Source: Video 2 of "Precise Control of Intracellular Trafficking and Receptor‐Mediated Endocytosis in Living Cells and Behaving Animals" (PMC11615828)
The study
The authors build a tool, RIVET, meant to tether chosen vesicles to cytoskeletal tracks through chemically or light-induced dimerization. One dimerizing partner is put on the vesicle. The other is put on microtubules by fusing it to EMTB, the microtubule-binding domain of ensconsin.

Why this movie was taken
It is part of the basic characterisation of EMTB as the microtubule anchor, by fluorescence recovery after photobleaching (FRAP). A COS7 cell transfected with EMTB-mCh is filmed live; no dimerizer is mentioned. Single panel, shown in inverted grey: darker means more EMTB-mCh signal, which labels microtubules. A local region is photobleached and then allowed to recover. The legend says a red square marks this region; it is not visible in the first or last frame. The Methods describe a laser scanning confocal, with one image taken before bleaching. Images every 10 s for 230 s according to the legend and printed clock (the Methods give a different FRAP timing). Scale bar 10 µm.

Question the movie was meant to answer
After local bleaching, does EMTB-mCh fluorescence return to the bleached region, and if so how much and how fast?

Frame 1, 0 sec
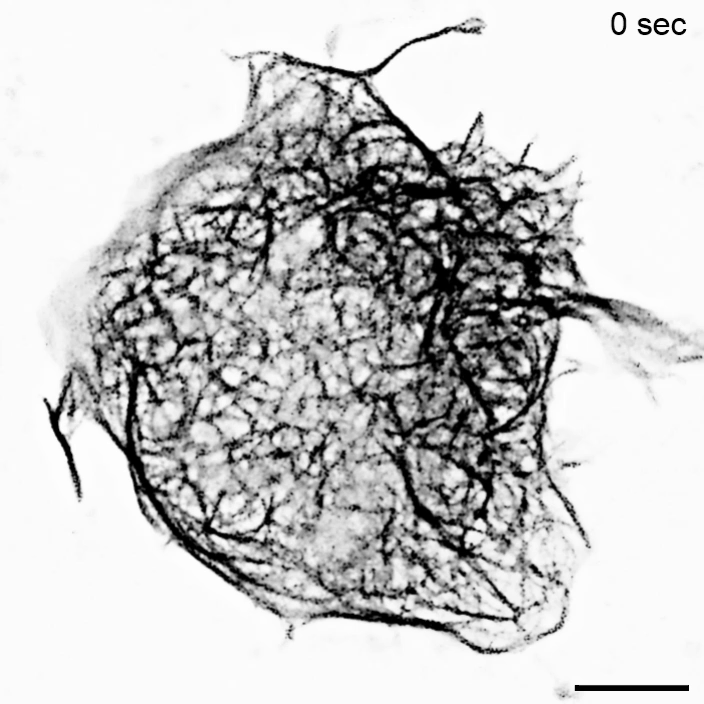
This COS7 cell carries its microtubules as a dense, interwoven mesh, made visible by EMTB-mCh bound along their walls. Microtubules are tubulin polymers that grow and shrink, and they serve as tracks for motor-driven vesicles. Ensconsin's binding domain attaches to the lattice non-covalently, so each EMTB-mCh molecule should bind, release, diffuse through the cytosol and rebind. Bleaching will destroy mCherry fluorescence locally, and any return must come from unbleached molecules arriving from elsewhere. They could exchange onto existing microtubules, or arrive with filaments that grow or slide in. The exchange rate matters for RIVET because it indicates how long each EMTB anchor stays on its track.

At present the network looks intact and probably unbleached: filaments run through the cell body without a sharply bounded gap, consistent with the single pre-bleach image. Microtubules curve along the cell margin in thick, strongly labelled bundles, extend into slender processes, and crowd most densely on one side of the cell body. Overexpressed EMTB may promote this bundling, but cell shape and thickness could also contribute. The fainter haze between filaments may be unbound EMTB-mCh, out-of-focus microtubules, or both. A single frame cannot show how quickly EMTB turns over.

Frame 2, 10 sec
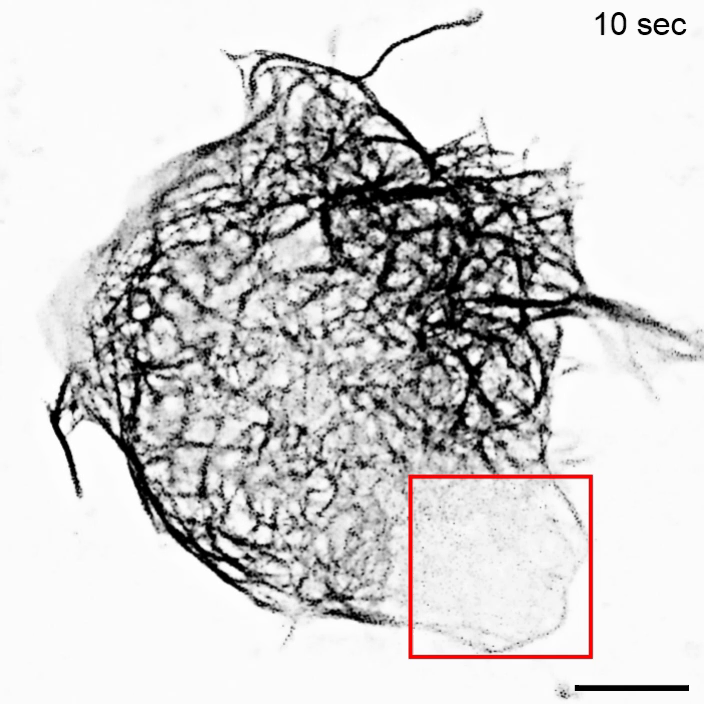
The bleach has destroyed most of the mCherry fluorescence in one peripheral lobe of the cell, about 16 µm across the marked square, leaving roughly a fifth of the lobe's earlier signal as a pale veil and a trace along the cell edge. Microtubules there have most likely not disassembled: bleaching silences the fluorophore, and the same lattice should still carry dark EMTB, though this label cannot prove it. The haze between filaments has dropped too, so EMTB-mCh was hit whether bound or free.

The loss is graded at its border. The mesh and the marginal bundle are dimmed for about 4 µm outside the square, which may reflect bleached and unbleached EMTB exchanging during the bleach, or simply stray laser light. No filaments have yet reappeared inside.

Elsewhere the microtubules stay strongly labelled, only about 7% dimmer on average, a reservoir for recovery. Many have changed position, by bending, sliding or a slight focus shift, so filament movement could also carry signal into the lobe.

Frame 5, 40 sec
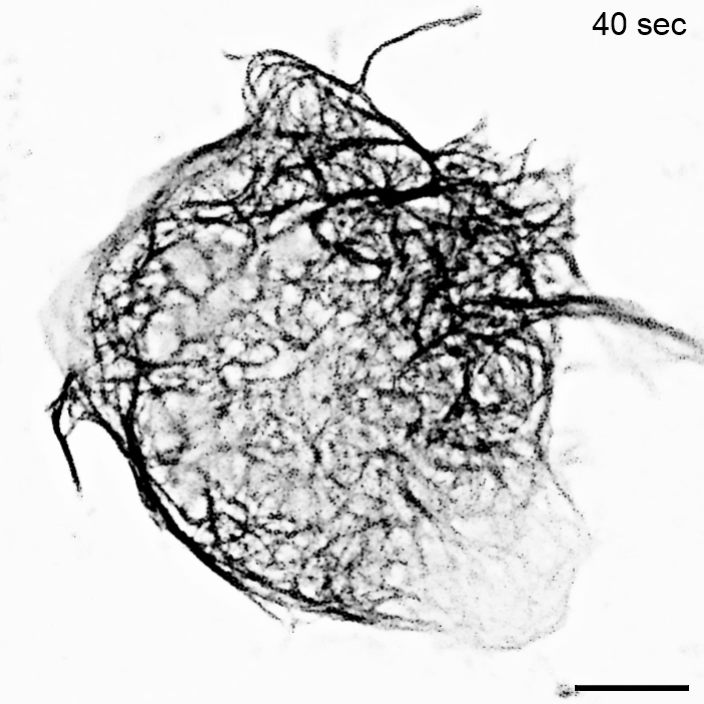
Unbleached EMTB-mCh is re-entering the lobe and labelling microtubules there. The signal returns progressively from the side facing the cell body: the blurred border fills first, and by 40 s faint filaments lie across the inner half of the lobe, whose signal has climbed from about 20% to 30% of its 0 s value, while the outer half has scarcely changed.

That inward-to-outward gradient suggests that supply limits the return. In COS cells, an N-terminal ensconsin (MAP7) fragment containing its microtubule-binding coiled coil recovered on single microtubules with a half-time of 2.6 s (PMC6133550). If EMTB unbinds about as fast here, the slow step is not release but spread: molecules probably bind, release and rebind repeatedly on the way into so large a bleached area. The broad, faint relabelling of many filaments fits exchange onto a surviving lattice, supporting the earlier view that the microtubules were not destroyed.

Some streaks near the border are darker and continuous with the cell body's mesh, so filaments may also be moving in. Microtubules in mammalian cells often grow several micrometres in 30 s, so growth or sliding could contribute. Elsewhere the fine mesh keeps rearranging while the thick bundles largely hold their places.

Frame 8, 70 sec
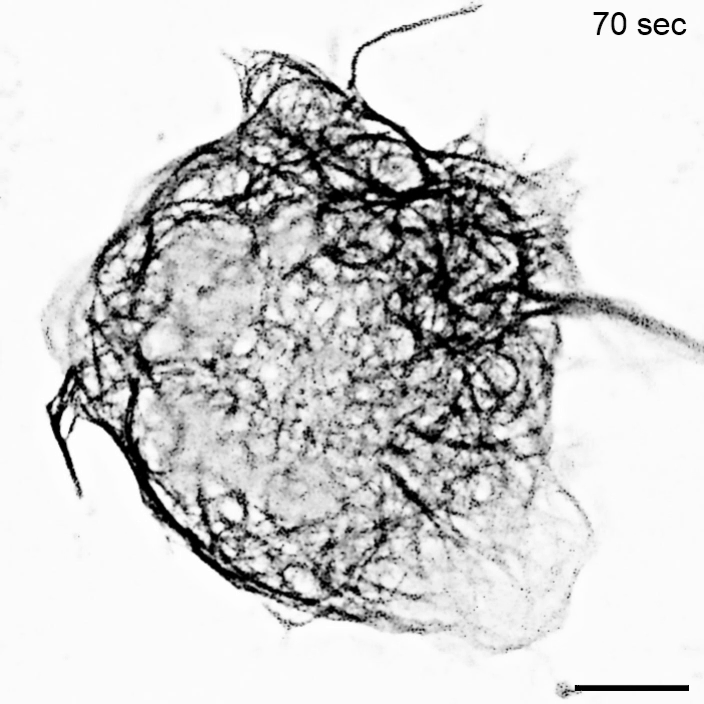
EMTB-mCh keeps flowing into the bleached lobe, and between 40 and 70 s the gain is at least as large as in the 30 s before. The inner half rises from about 30% to 45% of its 0 s signal, while the outer half has only begun to follow, so the inward-to-outward gradient steepens. This still fits supply-limited recovery, in which EMTB repeatedly rebinds on its way outward. Dilution by bleached molecules still in the lobe could also keep the outer part pale, and the images alone cannot separate slow spread from slow unbinding.

One straight bundle crossing the border darkens, and its dark stretch comes to reach about 3 µm farther into the lobe, mostly between 50 and 60 s. It stands out from its faintly relabelled neighbours, so already-labelled microtubules probably slid, bent or grew into place, although local relabelling or a shift in focus could also reveal it. Recovery here therefore need not be pure EMTB exchange.

In the unbleached cell body, the mesh loops rearrange within 10 s steps, and the bundle entering from the long process loses its inner stretch, by moving or leaving focus. A large rounded area also begins to lose the filaments that crossed it. The thick marginal bundle opposite largely holds its place.

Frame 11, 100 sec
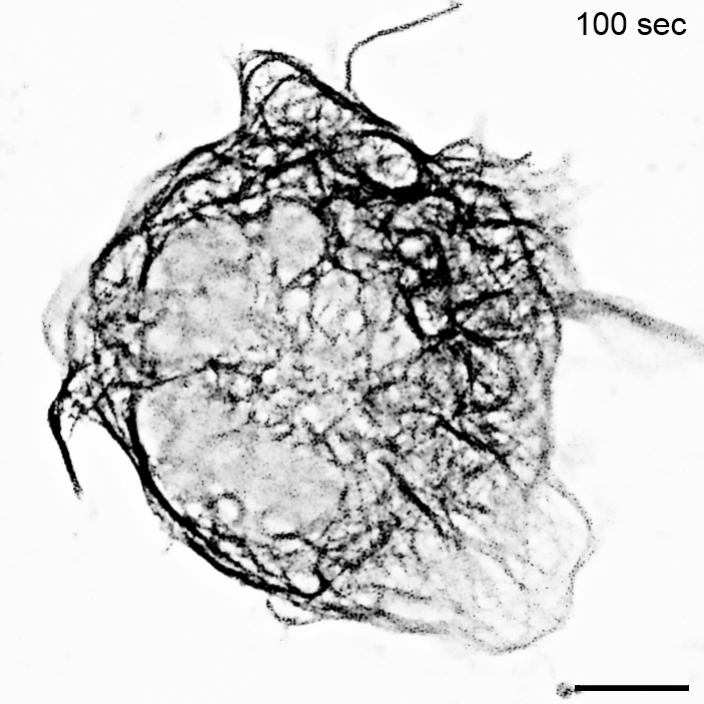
EMTB-mCh has now reached the far margin of the bleached lobe. Between 70 and 100 s, thin, separate microtubules become visible across its pale outer part and its rim darkens, though the whole lobe remains much fainter than the cell body. The inward-to-outward gradient persists but is shallower, as expected if EMTB spreads outward by repeated unbinding and rebinding. Because many filaments gain label together, exchange onto surviving microtubules probably accounts for most of the gain. The straight border bundle stays, and a second dark bundle now points toward the lobe, so filament movement may still contribute.

In the cell body, the filaments crossing large rounded areas have thinned, leaving smooth, hazy zones edged by microtubules. These are probably nuclei or nuclear lobes, which exclude microtubules, but no nuclear marker confirms this. Their clearer outlines suggest the cell or focal plane shifted in height, which could also sharpen the lobe's filaments and make recovery harder to judge by eye.

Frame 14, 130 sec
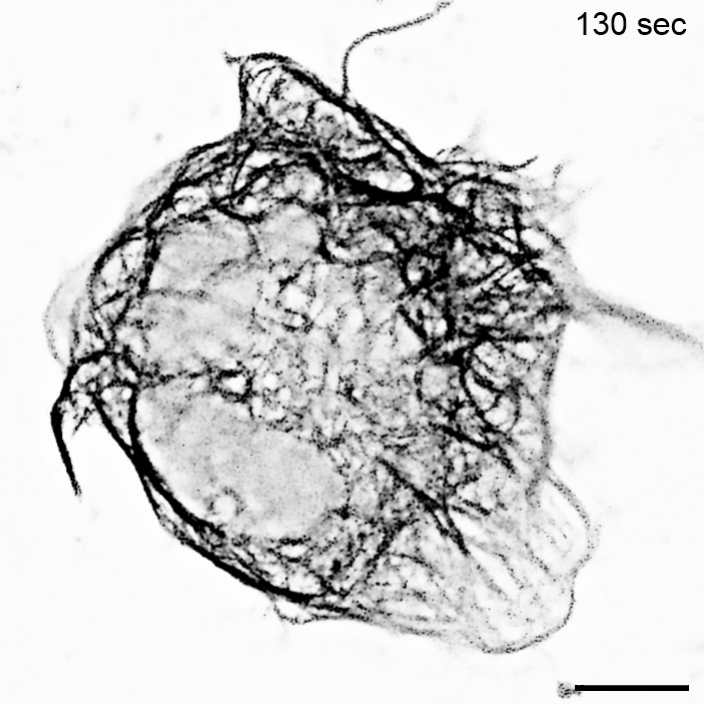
EMTB-mCh continues to relabel the bleached lobe without slowing: between 100 and 130 s its mean signal climbs from about 49% to 60% of the 0 s value, as large a step as any so far. The outer lobe's microtubules stand out better as roughly parallel strands running toward the margin, though they remain far paler than the cell body, as they partly were before bleaching. The gain across many filaments still fits unbinding and rebinding on a surviving lattice, with slow supply stretching the recovery over minutes. There is no sign of a plateau yet.

The straight border bundle now ends in a dark prong that reaches 1–2 µm farther into the lobe than at 100 s. That distance is compatible with growth or sliding, so moving filaments probably carry some label in, although label spreading along the bundle would look similar.

In the cell body, several microtubules bow into nested arcs and the upper marginal bundle separates into parallel strands. Motor or actomyosin forces may be bending and shifting them. Faint filaments cross the upper rounded zone while the lower stays smooth, so the upper one's identity as a nucleus remains uncertain; filaments above or below a nucleus could enter focus.

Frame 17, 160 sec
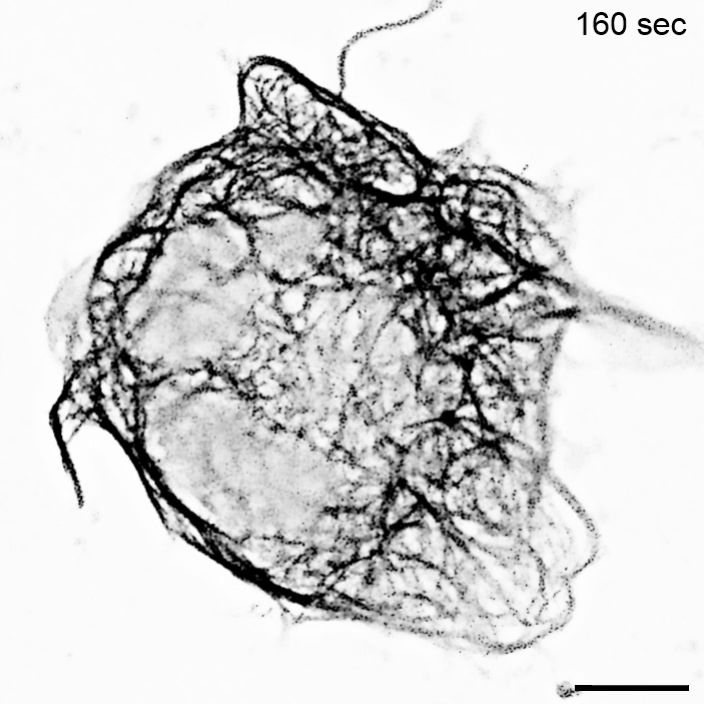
EMTB-mCh keeps accumulating on the lobe's microtubules, and the label is now more evenly shared among them. By 160 s the inner half holds a connected mesh and fine filaments reach the rim; both halves stand near two thirds of their own 0 s signal, so the outer half, which lagged at first, has caught up. It stays paler than the cell body partly because it held fewer microtubules from the start. Relabelling of many filaments together continues to favour exchange on a surviving lattice.

The relabelled filaments are also mobile: the outer lobe's nearly parallel strands give way to curved, crossing ones, mostly between 150 and 160 s, probably by bending or sliding, though a focus change could contribute. The dark bundle that had been reaching into the lobe has stopped advancing, its tip holding within about half a micrometre, so its earlier advance was not sustained growth.

In the cell body, a continuous bundle again joins the long process, and several filaments now converge on a dark knot near the lobe, perhaps where bundles cross. Faint filaments also cross the lower rounded zone, so its nuclear identity is less certain too.

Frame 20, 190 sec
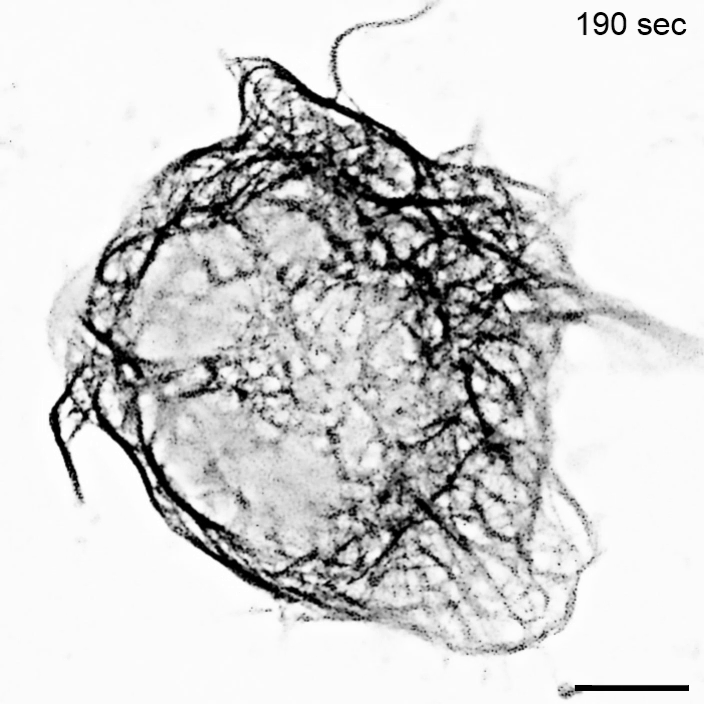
EMTB-mCh is still relabelling the lobe's microtubules at an undiminished pace: the lobe rises from about two thirds to three quarters of its 0 s signal over these 30 s, and the outer half now gains more than the inner half, reaching about 80%. Filaments in the inner half form a firmer mesh, and long, thin strands stand out as they fan toward the rim. Label is thus still spreading outward. Ongoing exchange fits, although the curved strands seen at 160 s have partly straightened, so rearrangement or focus could account for some of the added signal.

The dark knot near the lobe loosens from 170 s, leaving only a faint convergence by 190 s, while a neighbouring bundle comes to reach a few micrometres closer to the lobe. This supports the knot being a transient bundle crossing and keeps filament movement a possible minor source of signal.

In the cell body, strands along the upper margin come together again into one thick bundle, so the earlier splitting was reversible. Few filaments now cross the rounded zones, leaving their nuclear identity plausible but unproven.

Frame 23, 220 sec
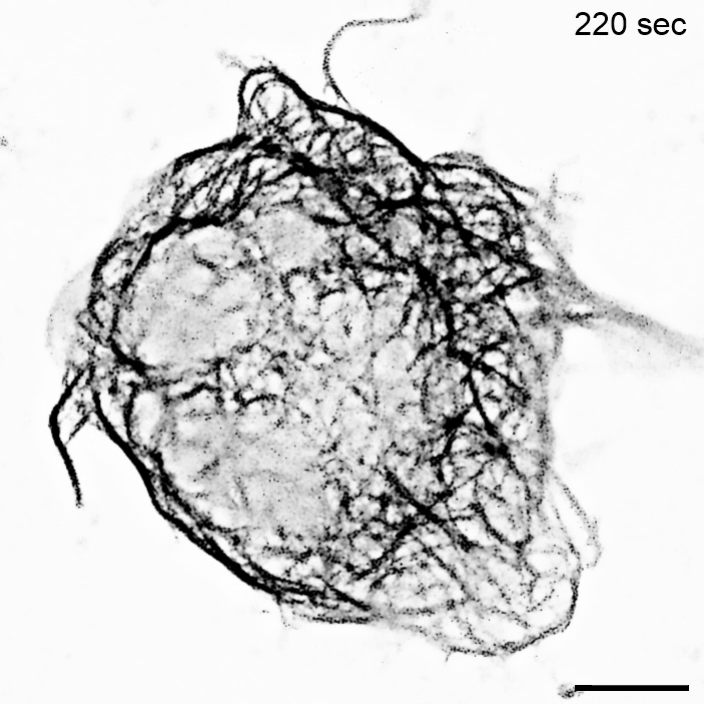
EMTB-mCh gains more slowly in the lobe over these 30 s, from about 74% to 79% of its 0 s signal, but it has not stopped. The outer half leads, nearing 90%, as the rim facing away from the cell body darkens, and the outer filaments again curve and cross. The dense mesh on the cell's crowded side looks more open and the unbleached body keeps dimming slowly, so part of the narrowing contrast reflects focus, filament movement or imaging bleaching rather than new label.

After nearly four minutes, then, most of the signal has returned, and allowing for the dimming elsewhere the lobe stands close to its starting level. EMTB anchors are probably exchangeable rather than fixed; a vesicle held by many of them could still stay tethered while individual molecules turn over.

In the cell body, microtubules gather into a continuous thick arc around the upper rounded zone, strengthening its resemblance to a nucleus, and a cable forms along the inner edge of the dense mesh. A dark knot also reappears near the lobe by 210 s, consistent with bundles repeatedly crossing and separating.

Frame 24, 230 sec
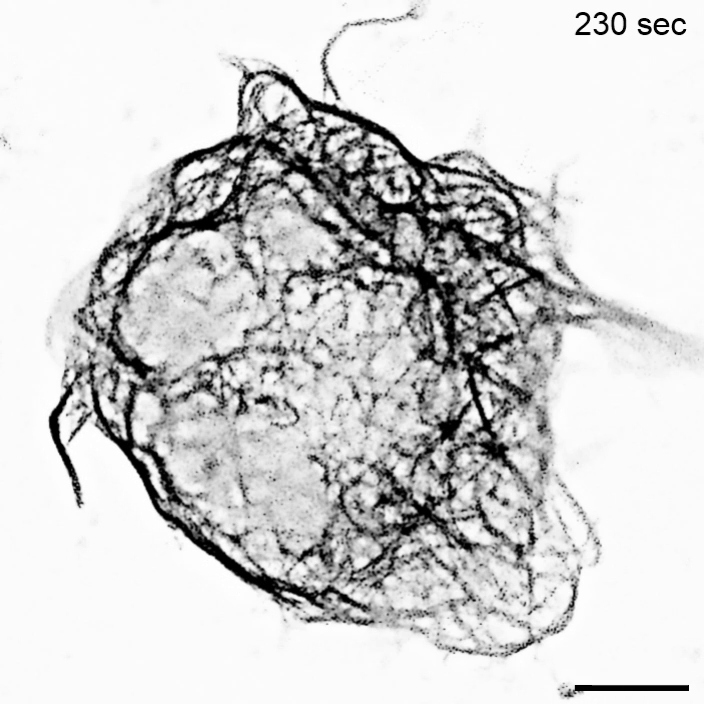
EMTB-mCh rises slightly further in the lobe over this last 10 s, mainly in its outer half, a step typical of the preceding minutes but too small on its own to separate from filament movement. Recovery therefore has not visibly reached a plateau. The lobe ends at about 80% of its 0 s signal, and close to all of it once dimming of the unbleached cell body is allowed for, although display clipping and focus change make that correction rough. Half of the starting level was regained around 90–125 s after the movie began. This supports reversible EMTB binding to a surviving lattice, with filament movement as an additional contributor. A mobile fraction would need a longer recording and unclipped intensities.

The microtubules themselves remain restless. Near the lobe's inner border, filaments now curve into loops and the straight bundle is less distinct, while strands above the upper rounded zone gather into a thick arch. The cable beside the dense mesh partly separates into parallel strands, probably through bending or sliding, although focus could contribute. RIVET's tracks may therefore move even while EMTB anchors exchange along them.

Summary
In this COS7 cell, EMTB-mCh decorates microtubules by non-covalent binding, so molecules should release, diffuse and rebind. At 0 s the label fills a dense, looping mesh and thick marginal bundles. By 10 s bleaching has removed about four fifths of the mCherry signal in one peripheral lobe. By 40 s faint filaments have returned in the lobe's inner half, and by 100 s thin microtubules are visible to its far margin. The signal then keeps climbing, somewhat more slowly after 190 s, and is still rising at the end: about 50% of its 0 s level at 100 s, 74% at 190 s and 81% at 230 s. Many filaments regain label together, which favours exchange of unbleached EMTB onto a surviving lattice. The outer half lags for the first minute and later catches up, suggesting that slow supply through repeated rebinding limits recovery; an N-terminal MAP7 (ensconsin) fragment exchanges on single microtubules in COS cells with a half-time of 2.6 s (PMC6133550). Bundles shifting at the border probably add a share. Throughout, mesh microtubules bend, loop, gather and separate, while the thick lower marginal bundle outside the lobe largely holds its place. EMTB anchors therefore seem exchangeable, on tracks that themselves move.

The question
Fluorescence clearly returns: compare the nearly empty lobe at 10 s with 40, 100, 190 and 230 s. Half of the starting level is regained around 90–125 s. At 230 s the lobe holds about 81% of its own 0 s signal. The unbleached cell body dims by about a fifth meanwhile, and allowing for that the lobe is back to roughly its starting level. The lobe remains paler than the cell body largely because its outer part was sparser and paler from the start. No plateau is reached, so the mobile fraction and final half-time stay open. The rise is nearly straight rather than a quickly flattening curve, which suggests that filaments moving in, or a slow change of focus, add to exchange. Clipping of the darkest bundles in the display also limits precision.

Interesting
First, the lobe's marginal bundle recovers less than its fine filaments: under half of its 0 s peak by 230 s, against more than 80% for the fine mesh. Bundles may offer more binding sites or hold EMTB longer, or the bundle may have moved, since the neighbouring stretch outside the lobe also lost about a third. Confidence is low to moderate. FRAP of bundles and single microtubules at several expression levels, with labelled tubulin as a reference, would test this.

Second, large rounded zones lose most of their crossing filaments, the upper by about 90 s and the lower by about 110 s, and thick arcs edge the upper one by 220 s. They could be nuclei or nuclear lobes that exclude microtubules, with haze from soluble EMTB-mCh or out-of-focus filaments. The loss is gradual, as a slow focus or cell-height change would give. The change is clear, the identity only moderately likely. A DNA dye and z-stacks would resolve it, and also show whether cell height changed.

Third, the thin process on the side away from the lobe swings: its tip ends about 6 µm, and its root 3–4 µm, from where they began, the tip passing out of the field for part of the movie. Margin contraction or sliding could carry it. I am confident of the movement, not its cause. Imaging actin and membrane, with and without myosin inhibition, would test this.

